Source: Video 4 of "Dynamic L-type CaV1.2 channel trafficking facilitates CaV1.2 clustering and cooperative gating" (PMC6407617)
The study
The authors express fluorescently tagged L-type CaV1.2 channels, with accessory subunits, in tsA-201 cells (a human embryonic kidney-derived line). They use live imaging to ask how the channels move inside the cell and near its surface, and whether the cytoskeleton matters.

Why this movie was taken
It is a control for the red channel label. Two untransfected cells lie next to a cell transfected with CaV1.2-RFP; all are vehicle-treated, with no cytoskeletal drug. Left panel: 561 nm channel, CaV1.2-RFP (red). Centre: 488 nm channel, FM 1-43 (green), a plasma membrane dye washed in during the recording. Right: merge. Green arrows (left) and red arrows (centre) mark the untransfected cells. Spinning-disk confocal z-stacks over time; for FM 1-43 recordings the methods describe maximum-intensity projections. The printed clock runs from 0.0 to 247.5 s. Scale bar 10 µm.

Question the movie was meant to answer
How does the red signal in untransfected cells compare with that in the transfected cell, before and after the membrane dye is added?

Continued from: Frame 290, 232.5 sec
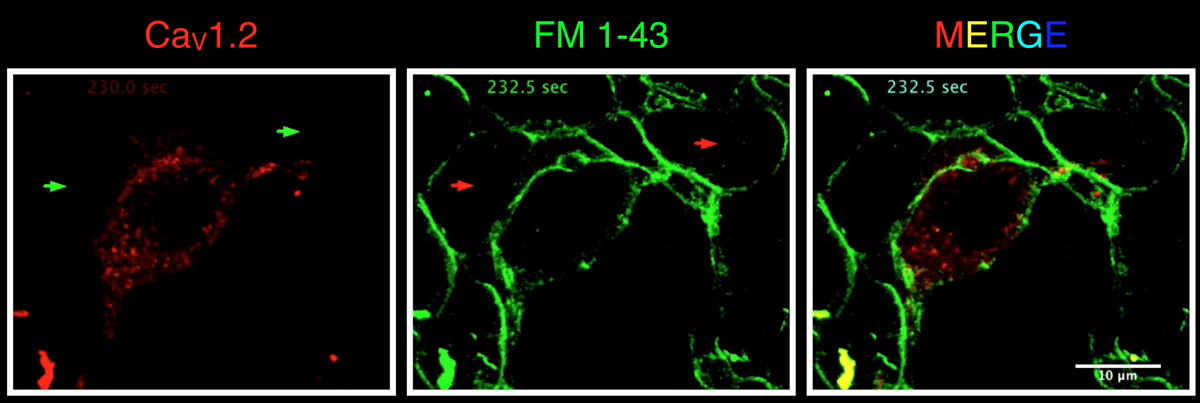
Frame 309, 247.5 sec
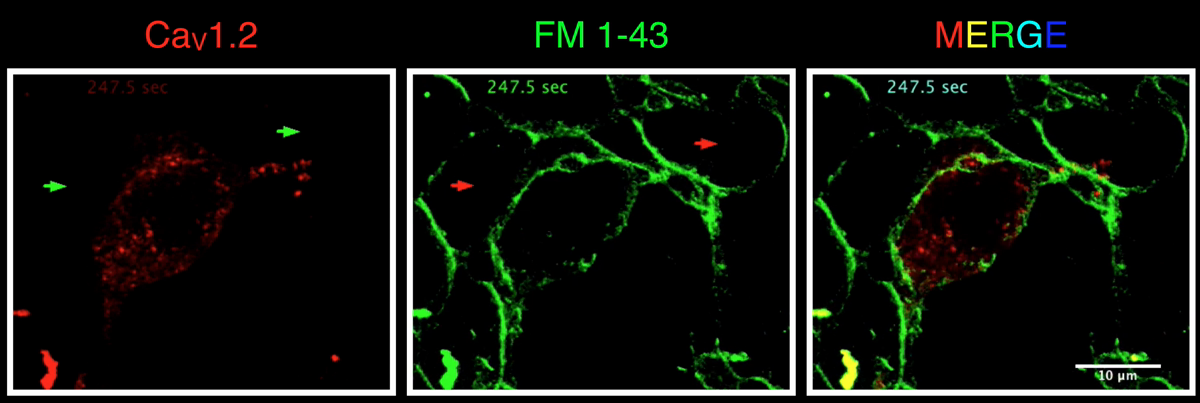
The transfected cell ends the recording still moving its CaV1.2 compartments about within a largely stable layout. At the tapering base, several bright puncta gather toward the presumed nucleus by about 242.5–245 s and partly disperse by 247.5 s, as vesicles that move briefly and pause would. The arm's strand separates into distinct spots and its upper outer spots stand out again, so their earlier fading was not lasting and gives no support for net inward transport. The tapering tip dims, through redistribution or defocus.

FM 1-43 still outlines mainly surface membrane after some 220 s of exposure, with no clear internal accumulation, though its staining has dropped to about half of its maximum. The bead on the lower margin extends into a short curved profile by 247.5 s, so its shrinkage was not a final retraction; the ring persists around CaV1.2 signal.

The left-hand neighbour remains dark in the CaV1.2 channel, as before dye. The right-hand one does too, except where the arm's outer spots overlap its edge with little matching dye. Ordinary membrane staining therefore does not visibly mimic CaV1.2-RFP here; only very heavily stained objects appear to leak.

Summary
The transfected tsA-201 cell carries CaV1.2-RFP mainly in puncta, probably trafficking vesicles and other internal compartments. From 0 to 22.5 s, before dye, puncta shift locally while a crowded patch beside the presumed nucleus persists. This would suit motor transport with pausing, although no cytoskeleton is labelled. FM 1-43 begins inserting into outer membrane leaflets at about 27.5 s, outlines the untransfected neighbours by 32.5 s, and is within about 10% of its maximum by 97.5 s. As it arrives, a fainter CaV1.2 haze fills in between the puncta, and the cell's CaV1.2 signal doubles by about 55 s.

From about 55 to 160 s, CaV1.2 signal also accumulates beyond the end of the cell's arm, overlapping the edge of the right-hand neighbour. Elsewhere compartments exchange places without clear net transport. Surface folds and small protrusions remodel, most actively at the tapering base (about 130–162.5 s), and a ring about 2 µm across persists on the arc. CaV1.2 signal declines slowly after its peak, and after about 195 s both labels fade together, FM 1-43 to about half of its maximum; focus drift or bleaching with dye loss could explain this, so channel loss cannot be inferred. No cell shows clear dye uptake.

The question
Both arrowed untransfected cells show essentially no signal in the CaV1.2 channel before dye (0–22.5 s) or on their stained borders after it (32.5–247.5 s), whereas the transfected cell shows clear puncta throughout. The 0.0 s frame shows negligible autofluorescence at this display setting; the 97.5 and 195.0 s frames show that strongly stained neighbour borders still give no visible CaV1.2 signal. The movie answers the question clearly by eye for ordinary membrane staining. The exception is a cluster of up to about 3 µm² inside the right-hand neighbour's outline, with much less FM 1-43 than the contact beside it and continuous with the arm, so probably the arm's tip above or below that cell. Very bright stained objects near the field edge do appear in the CaV1.2 channel, so heavy dye may leak. Leakage below the display threshold remains possible, and overlap in projection does not prove surface channels.

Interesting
First, CaV1.2 puncta keep moving while FM 1-43 stays essentially at the surface for about 220 s. In atrial HL-1 cells, surface CaV1.2 is internalised with a time constant of about 7.5 min [PMC6135870], so limited uptake is expected. Yet in another recording of this study, a transfected cell accumulates dye in CaV1.2-bearing compartments about 2 min after staining. Uptake may vary between cells, or small endocytic vesicles may be too dim here; confidence is low to moderate. Longer dye loading followed by washout, or antibody feeding to an extracellular CaV1.2 tag, would test this.

Second, the haze rises only in the transfected cell and only as dye arrives. The same other recording shows a similar rise, so a chance focus drift is less likely; the wash or dye may alter cell shape, focus or channel distribution. Confidence is low on the cause. Dye-free washes with a cytosolic volume marker, an ER marker and focus lock would separate these.

Third, CaV1.2 signal grows at the arm's tip over the right-hand neighbour. Outward delivery into an extending process is likelier than transfer into the neighbour; confidence is moderate for accumulation and low for its route. Individual z-slices and a membrane label confined to the transfected cell would test both.

